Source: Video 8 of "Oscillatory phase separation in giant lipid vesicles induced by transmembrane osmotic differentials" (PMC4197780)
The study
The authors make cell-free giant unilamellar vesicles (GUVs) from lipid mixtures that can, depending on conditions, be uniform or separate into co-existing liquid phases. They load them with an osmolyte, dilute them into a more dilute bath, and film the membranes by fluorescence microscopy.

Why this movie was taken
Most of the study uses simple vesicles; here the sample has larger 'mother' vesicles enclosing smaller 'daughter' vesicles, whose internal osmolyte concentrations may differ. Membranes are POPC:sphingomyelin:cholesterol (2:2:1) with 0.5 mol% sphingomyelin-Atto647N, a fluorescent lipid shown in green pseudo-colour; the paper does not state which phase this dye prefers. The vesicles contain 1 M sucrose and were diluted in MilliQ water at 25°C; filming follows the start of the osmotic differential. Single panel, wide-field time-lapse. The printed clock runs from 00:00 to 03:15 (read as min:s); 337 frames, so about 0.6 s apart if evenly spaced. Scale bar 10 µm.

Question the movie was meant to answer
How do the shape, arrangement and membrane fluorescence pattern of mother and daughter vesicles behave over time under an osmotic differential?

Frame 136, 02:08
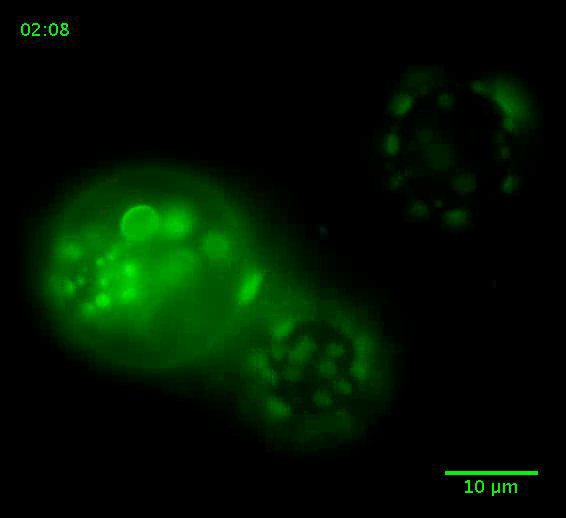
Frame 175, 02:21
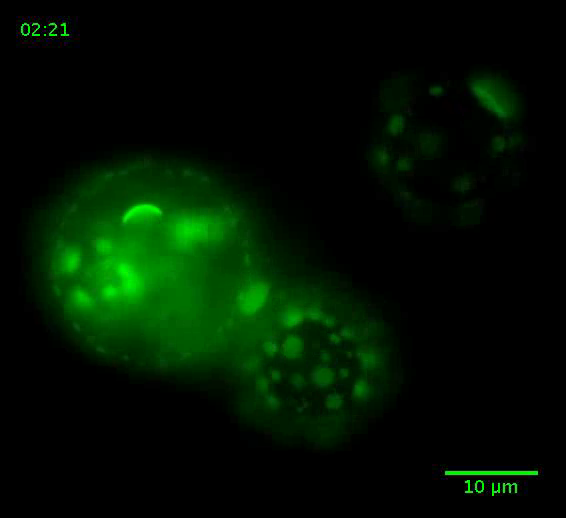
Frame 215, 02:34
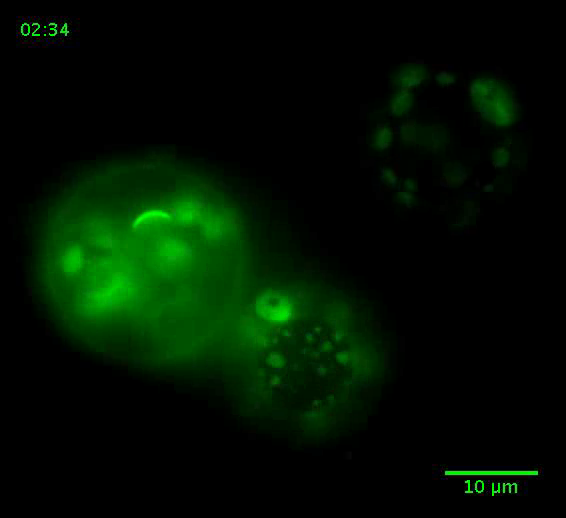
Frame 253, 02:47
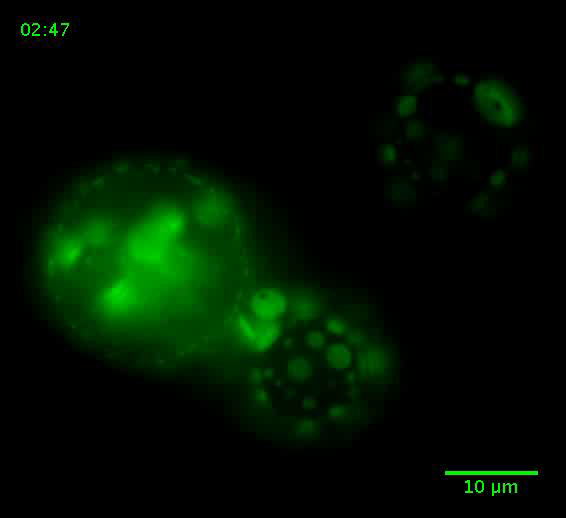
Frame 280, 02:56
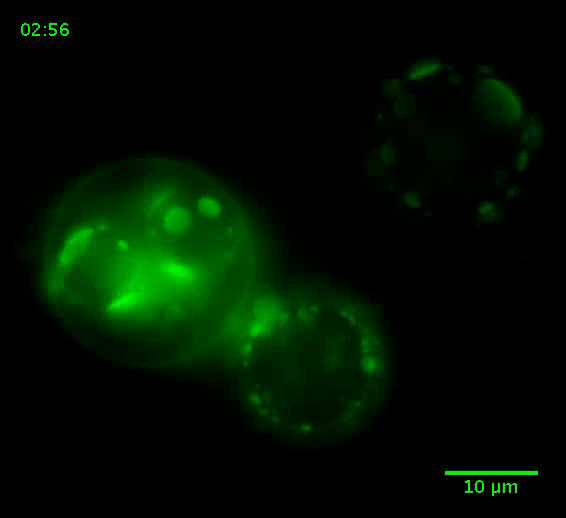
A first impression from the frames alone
Atto647N-rich membrane at the mother-daughter contact survives remixing that clears the rest of the daughter. Frames show a bright patch at the contact persisting while the daughter's other domains dissolve near 02:32 and 02:53. From 03:05 an arc on the daughter's own rim facing the mother is resolved, and it remains at 03:11-03:15 while the rest of her rim becomes nearly smooth. Inference: adhesion or close contact may stabilise or pin one phase locally, making a contact site a memory between cycles. The notes favoured a docked vesicle for the early patch; the late arc makes a contact-stabilised domain a real alternative.

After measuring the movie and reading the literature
Contact patch is probably another expelled vesicle
A bright membrane patch sits between a mother vesicle and her expelled daughter while the daughter's own spots fade, but it first appears as two bright caps vanish from inside the bursting mother, so it probably belongs to a second expelled vesicle and not to a membrane memory at the contact.

What would settle this, two-colour or z-resolved imaging of many contacts, cannot be done here. All counts below come from one mother (M), one daughter (D) and one contact.

The bright patch is real and remains through 3 of 3 D clearings after it appears, although it touches D in only two, and the last is confounded by focus. Yet it does not begin at the contact. Until frame 88 two bright caps lie inside M's right half. At frames 89-90 they sharpen and appear to border a small vesicle at M's rim; by frame 91 they are gone and a blurred patch lies on or just outside that rim, while most of M's rim domains fade and her fitted radius falls slightly. I infer that a second, already phase-separated vesicle (D2) was expelled as M burst; the pore was not seen. When M clears again at frames 179-181 her radius drops about 2% and the patch moves outward by about 14 px. At her third clearing, frames 260-268, there was no jump, so the link with M's bursts is 2 of 3. D's clearing before the patch arrived left no facing patch. A separate vesicle need not remix when D does.

The late arc is less certain. Against my reading, it keeps 0.73 of its contrast after remixing, more than all six strong free domains (0.33-0.69). In favour, the margin over the best is small, the rest of the rim is not cleared (its pattern still correlates at 0.59), and M's rim overlaps there. Subtracting both rims from the arc leaves 52-57, about the excess of a free domain far from M (53). The arc was also only a blur until frame 306, then sharpened while D's free domain stayed in focus. It may therefore be a D2 cap against D, or a D domain moving into focus; neither needs a contact effect, and neither is proved. Video 7 shows a uniform vesicle brighter on its neighbour-facing side, of unknown cause and without in-plane contact.

The paper describes D's expulsion and M's cycle; Figure 6G-H shows the caps' loss and the new patch without comment in the passages read. Figure 3-figure supplement 1 does not bear on contact. Adhesion theory (PMC3565373) allows a contact effect but is not tested here.

Verdict: observation partly confirmed; contact memory not supported. What remains is one probable, unremarked expulsion, a new instance of a known event.

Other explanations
1. Contact stabilises a phase on D (first reader). For: the arc keeps more contrast than 6 of 6 strong free domains and stays put. Against: margin is small (0.73 versus 0.69), M's rim overlaps there, the arc was only a blur before frame 307, and the patch predates D contact and moves. Patch about 5%, arc about 15%.
2. The late arc is a D2 cap pressed on D. For: D2 was in the crevice; the arc comes into focus independently of D's other domains. Against: from frame 309 it follows D's circle closely. About 30%.
3. The patch is M's own large domain or bud. For: it lies on M's edge at frames 91-178. Against: it outlasts M's clearings near frames 180 and 264, is far larger than M's rim domains, and appears as the inner caps vanish. About 10%.
4. Outside vesicle or debris drifting in. Against: appearance within about one frame of the caps' loss. About 5%.
5. Optics only. Cannot give the sharp disc with a hole, but likely contributes to the arc. In Video 7 a homogeneous vesicle's rim is brighter on the side facing its neighbour in 8 of 8 frames measured (82-142 facing, 36-80 at its dimmest), but those vesicles do not touch in plane and the cause was not isolated.

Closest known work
PMC4197780 (source; passages and two figures opened): same movie, reports D's expulsion and oscillation in component vesicles, and calls expulsion well known (citing Moroz 1997, Oglecka 2012; not opened). Left as new: only a probable later expulsion, of a vesicle already bearing large domains, at M's own remixing; one event, visible but uncommented in Figure 6G-H.
PMC3565373 (passages opened): theory that bound and unbound membrane segments have separate phase transitions; the principle behind the contact reading. Differs: no osmotic cycles or memory; this movie does not test it.
PMC7474073 and PMC11811682 (abstracts only): geometry or confinement positions lipid domains; no remixing cycles.

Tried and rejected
First mother circle fits missed the rim and were discarded; a robust ridge fit replaced them. The blob tracker hopped to D's own domain near frame 196 and later between disc and band, so only 'still bright' is used. Mother-rim texture SD changed weakly (2.1 to 1.8) at frames 180-182; polar unwraps show it better. My first account said the arc was within the range of the free domains; on recount it is above all six strong ones, so the arc probability was lowered. Literature searches (titles and abstracts) found no report of contact-held domains through osmotic cycles.

